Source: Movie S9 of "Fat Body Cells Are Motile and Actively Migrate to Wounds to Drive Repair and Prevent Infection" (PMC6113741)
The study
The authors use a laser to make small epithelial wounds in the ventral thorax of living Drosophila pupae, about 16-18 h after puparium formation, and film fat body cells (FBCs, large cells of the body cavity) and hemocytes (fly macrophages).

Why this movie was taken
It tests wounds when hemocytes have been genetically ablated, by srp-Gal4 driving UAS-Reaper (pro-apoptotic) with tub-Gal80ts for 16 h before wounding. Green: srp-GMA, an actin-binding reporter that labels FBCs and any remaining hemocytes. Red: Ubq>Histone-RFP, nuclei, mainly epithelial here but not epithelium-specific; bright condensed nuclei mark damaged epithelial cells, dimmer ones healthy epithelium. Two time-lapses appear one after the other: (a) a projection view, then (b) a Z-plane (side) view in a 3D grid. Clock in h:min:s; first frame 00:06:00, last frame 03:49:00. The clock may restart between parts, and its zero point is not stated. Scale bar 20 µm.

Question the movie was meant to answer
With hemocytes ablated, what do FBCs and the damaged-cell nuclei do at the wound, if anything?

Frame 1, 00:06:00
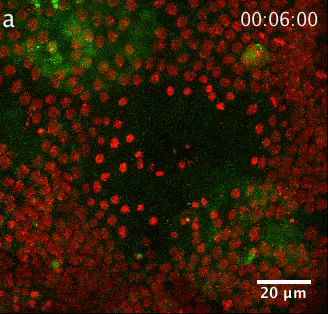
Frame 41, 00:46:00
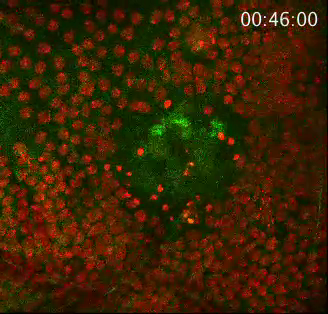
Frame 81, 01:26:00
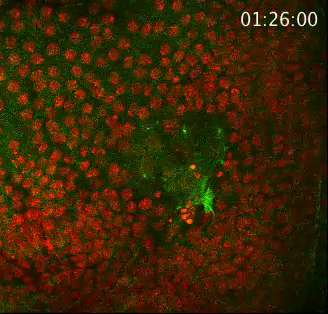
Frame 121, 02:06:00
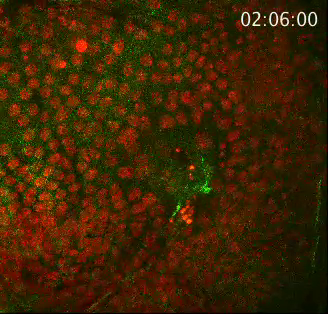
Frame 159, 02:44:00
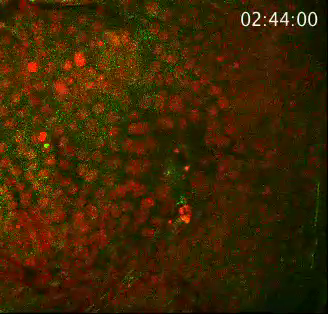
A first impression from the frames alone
Many bright damaged nuclei disappear from the margin without visible phagocytes. Frames: numerous compact nuclei ring the left and upper margins at 6-24 min; few remain distinct there by 69-78. The left side has almost no concentrated FBC actin and no visible hemocyte influx. Inference: they may be pushed under neighbouring cells and out of depth, engulfed by epithelial neighbours, degraded, or the cells may recover so that their chromatin dims. This tempers the conclusion that debris stays without hemocytes, because some is lost from view by a route the movie does not identify. Bleaching or z drift could contribute, but central fragments and the lower cluster stay bright.

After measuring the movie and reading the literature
Fat body cell sweeps dead nuclei outward
In this one wound, the bright nuclei of damaged skin cells that vanish from the left margin move outward to the wound rim as a giant fat body cell spreads over it, a sweeping of debris that the authors already report and mark in their Figure 4.

First, what is missing. No wound of this genotype without a fat body cell was available among the movies opened, so the cause is inferred. The match in time between nuclei and the fat body front depends on the green threshold (correlation 0.14, 0.70, 0.97). In Movie S2's large wound the number of compact spots does not fall when fat body cells arrive. And the final fate of most nuclei cannot be followed.

The first reader saw bright, compact nuclei ringing the left and upper margins early, and few by about 70 minutes. That loss from view is real by eye and in the left-ring pixels, though a plain spot count misses it.

The statement that nothing visible acts there is incomplete. The fat body cell is bright only in patches, and its dim body spreads over the left side from about frame 20. Under one fixed rule, all 7 compact nuclei on the left moved outward between frames 30 and 46, by 6.0-12.1 um, while the epithelium moved slightly inward. At frame 46 six of the seven lay ahead of the fat body front; one lay behind it. On the upper margin only 2 of 4 moved outward; the other two slid along the right-hand edge and stayed bright. The lower cluster did not move and kept its brightness, against drift and bleaching.

All seven left nuclei were still bright at frame 43, so they moved before they faded. They then overlapped healthy nuclei at the rim and could not be told apart. In the separate side-view recording, red nuclei go down the flank of the fat body cell below the sheet (seen, not counted).

The reader listed 'pushed under neighbouring cells and out of depth' among the possible fates. That guess is supported as far as the rim. The claims that the movie identifies no route, and that this tempers the paper, are not. The paper says that most debris is swept aside by fat body cells when hemocytes are ablated, circles five nuclei of this recording in Figure 4B, three of them outside the margin at 1 h 11 min, and follows others downward in Figure 4C. It does not claim that debris remains.

Open: uptake by epithelium or fat body cell, or breakdown, after the rim. The larger, intermediate nuclei on the left were lost by the tracker, so nothing is claimed for them. The finding is a partial description of a published result.

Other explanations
1. Epithelial engulfment at the rim: about 0.1 for some nuclei. Small specks sit among epithelial nuclei at frames 46-72; there is no membrane marker. It does not explain the outward move.
2. Uptake by the FBC: about 0.15 for a minority. The paper shows this elsewhere (Fig. 4D). Track 1 lies within the green in projection, which does not prove uptake.
3. Recovery with dimming: about 0.03 for compact nuclei, which shrink. Not excluded for larger intermediate nuclei, which were lost by the tracker (4 of 4 on the left).
4. Degradation as the main cause: about 0.05. All 7 left nuclei move while still bright, but the later fading could include it.
5. Drift, bleaching, focus: under 0.05 as main cause. The lower cluster stays in place and bright, and the epithelium moves the other way. Loss of depth probably contributes at the end.
6. Tissue recoil or flow not caused by the FBC: about 0.05. The reversal follows FBC arrival, but no FBC-free wound was available to exclude it.

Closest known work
Nearest: PMC6113741 (opened), same movie, same nuclei, same conclusion. What is left as new is only a measurement: 7 of 7 left compact nuclei moved 6.0-12.1 um outward, and 2 of 4 upper ones did. PMC6101747 (opened, passages on debris): hemocytes phagocytose necrotic debris in pupal wounds; no FBC sweeping in the passages read. PMC10943363 (opened, passages): nuclei near pupal notum wounds enlarge and gain ploidy; not about debris. PMC5712531 and PMC4728319 (search results only): epithelial engulfment in the fly ovary, relevant only to the engulfment rival.

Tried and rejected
Plain spot counting on the left: no fall, contaminated by epithelial speckle. Tracks past about frame 52: tracks 0, 4 and 9 merge onto one spot, so not used for fate. My earlier hand-picked set of nine nuclei overstated the upper margin; replaced by a fixed rule on all seeds. FBC front timing: correlation 0.14-0.97 depending on threshold, so not relied on; front estimates for track 7 jump to 38 um and are unusable. The epithelial-edge estimate is unreliable in several frames. The Movie S2 large-wound count does not fall after FBC arrival. Drift, bleaching and frame repeats were checked and do not explain the loss.

